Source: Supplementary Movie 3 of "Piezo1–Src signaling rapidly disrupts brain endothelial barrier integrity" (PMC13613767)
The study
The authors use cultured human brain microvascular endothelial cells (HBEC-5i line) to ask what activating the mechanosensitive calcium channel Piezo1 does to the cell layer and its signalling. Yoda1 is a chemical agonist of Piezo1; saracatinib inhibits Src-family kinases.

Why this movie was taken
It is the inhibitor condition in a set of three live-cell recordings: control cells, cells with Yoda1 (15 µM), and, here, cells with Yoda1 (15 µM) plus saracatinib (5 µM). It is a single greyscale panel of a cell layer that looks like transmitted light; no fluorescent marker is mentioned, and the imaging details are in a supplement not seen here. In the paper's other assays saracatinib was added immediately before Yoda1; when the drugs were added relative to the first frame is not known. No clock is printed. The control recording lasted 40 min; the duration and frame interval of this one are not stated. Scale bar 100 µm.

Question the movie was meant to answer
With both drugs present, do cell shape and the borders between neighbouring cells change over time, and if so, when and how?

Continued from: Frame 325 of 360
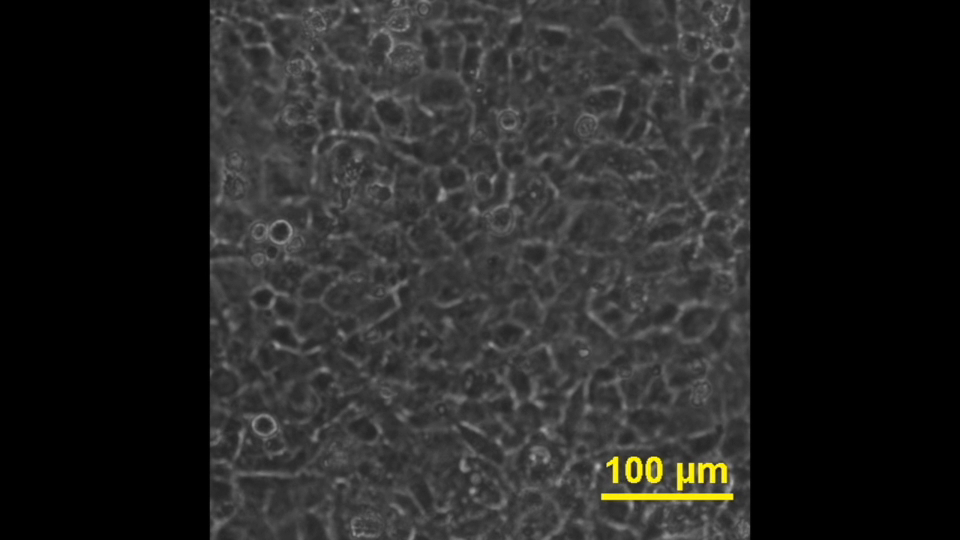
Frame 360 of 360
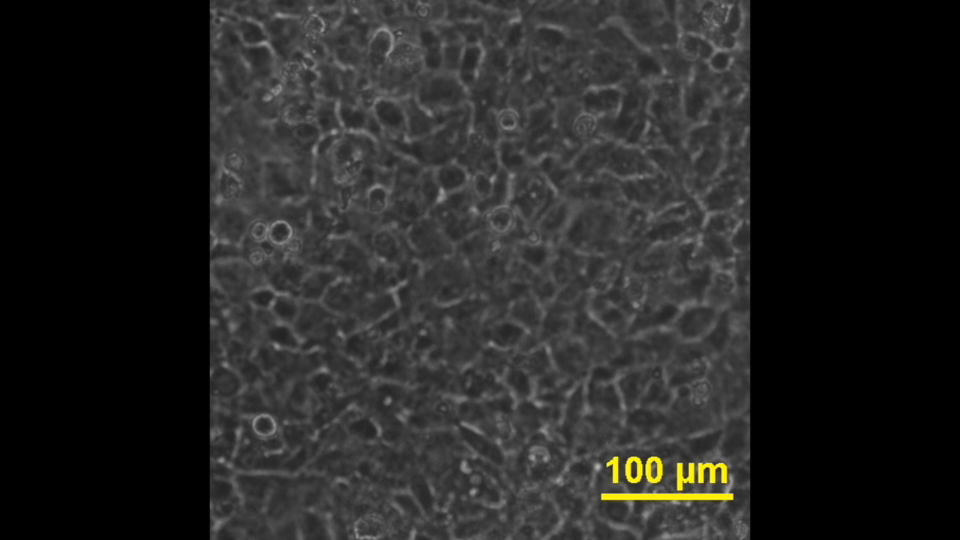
The endothelial sheet ends the recording largely joined, with changes confined to single cells. The two-lobed body turns by about another quarter revolution: its pale lobe swings from beside the dark one to beneath it while both lobes keep their size. Tumbling of a detached cell or fragment explains this, so the body reveals neither that it is alive nor that its cortex is contracting.

On the left, one small polygonal cell ends flatter and less fully ringed, while its neighbours keep their corners, suggesting local relaxation or spreading. Small loose bodies pass over intact borders; one lies beside and partly over the dying upper-left cell, making its remnant look brighter. The smooth pale patch next to that cell can no longer be clearly made out at the end. It may have been closed by neighbours, or lost to blur and the passing body.

Across this movie, shape and borders change locally and in both directions, without layer-wide retraction; the one persistent gap candidate is about 15 by 25 µm and mostly recedes. That is what blocking a Src-dependent Yoda1 response would look like, but this movie alone cannot show whether there was a response to block.

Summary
Brain endothelial cells keep a sheet closed by balancing junctional adhesion and spreading against actomyosin tension. Piezo1 opening admits calcium, which can raise that tension; in lung endothelium Yoda1 also makes cells internalise VE-cadherin, with calpain breaking down the junctions under high vascular pressure [PMC6600969], and in other endothelia Src-family kinases can loosen junctions. Here Yoda1 drives Piezo1 while saracatinib blocks those kinases. Times are frame numbers, because the interval is unknown.

The cells start confluent and barely change through frame 5. By frame 23 a few round up, and by frame 66 scattered cells compact while the sheet as a whole does not. By frame 101 cells both draw up and flatten, and a smooth pale patch in the upper-left sheet, possibly a small gap, lengthens to about 25 µm. From frame 110 a cell beside it contracts, blebs and becomes granular within about ten frames, probably dying. Loose bodies drift over largely stationary borders, mainly after frame 180. A two-lobed body visible from about frame 80 creeps some 40 µm and, once clearly two-lobed, turns without changing form. The pale patch narrows after about frame 280 and is no longer clear at the end.

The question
Yes, shapes and borders change, but locally, gradually and in both directions, from about frame 23 to frame 360. There is no layer-wide retraction. The one lasting gap candidate, about 15 by 25 µm, cannot be told from a thin cell edge. Borders soften steadily from about frame 45 while loose bodies stay crisp, so focus drift prevents reading that as junction weakening.

The companion recordings help. With Yoda1 alone, the area of bright, raised borders grows by about half between frames 5 and 80 as many cells compact, then subsides. Here the rise is smaller, about a third, largely complete by frame 15 and already falling by frame 66; in the control it only declines and then levels off. A blunted, shorter contraction fits a Src-dependent part of the Yoda1 response. But this is one recording per condition with different focus histories, and the early rise here partly reflects the video sharpening after its first frames. The control's cell pattern also rearranges at least as much by the end, so neighbours persisting is not evidence of protection. Narrow gaps and junction proteins remain invisible.

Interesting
First, single cells still compact between frames 33 and 66, and a pale patch enlarges to frame 101 despite saracatinib. This could be residual, Src-independent contraction, or ordinary remodelling. I am fairly sure of the shape changes but unsure that the patch is a gap; labelled VE-cadherin, a membrane dye and a leak tracer would settle it, with a ROCK or myosin inhibitor to test contraction.

Second, the dying cell contracts before it blebs, and the pale patch beside it later narrows. Caspase-driven contraction with slow resealing by neighbours would explain this. I am fairly sure of the sequence, but unsure of the death type or resealing. Annexin V, propidium iodide and actin imaging would separate these.

Third, drifting bodies become several times more frequent after about frame 180, a surge not seen in either companion recording. Shed dying cells or debris brought in by flow would both explain it, so a drug link is a guess. Counting detached cells and viability across control, Yoda1-only, saracatinib-only and combined wells would test it.

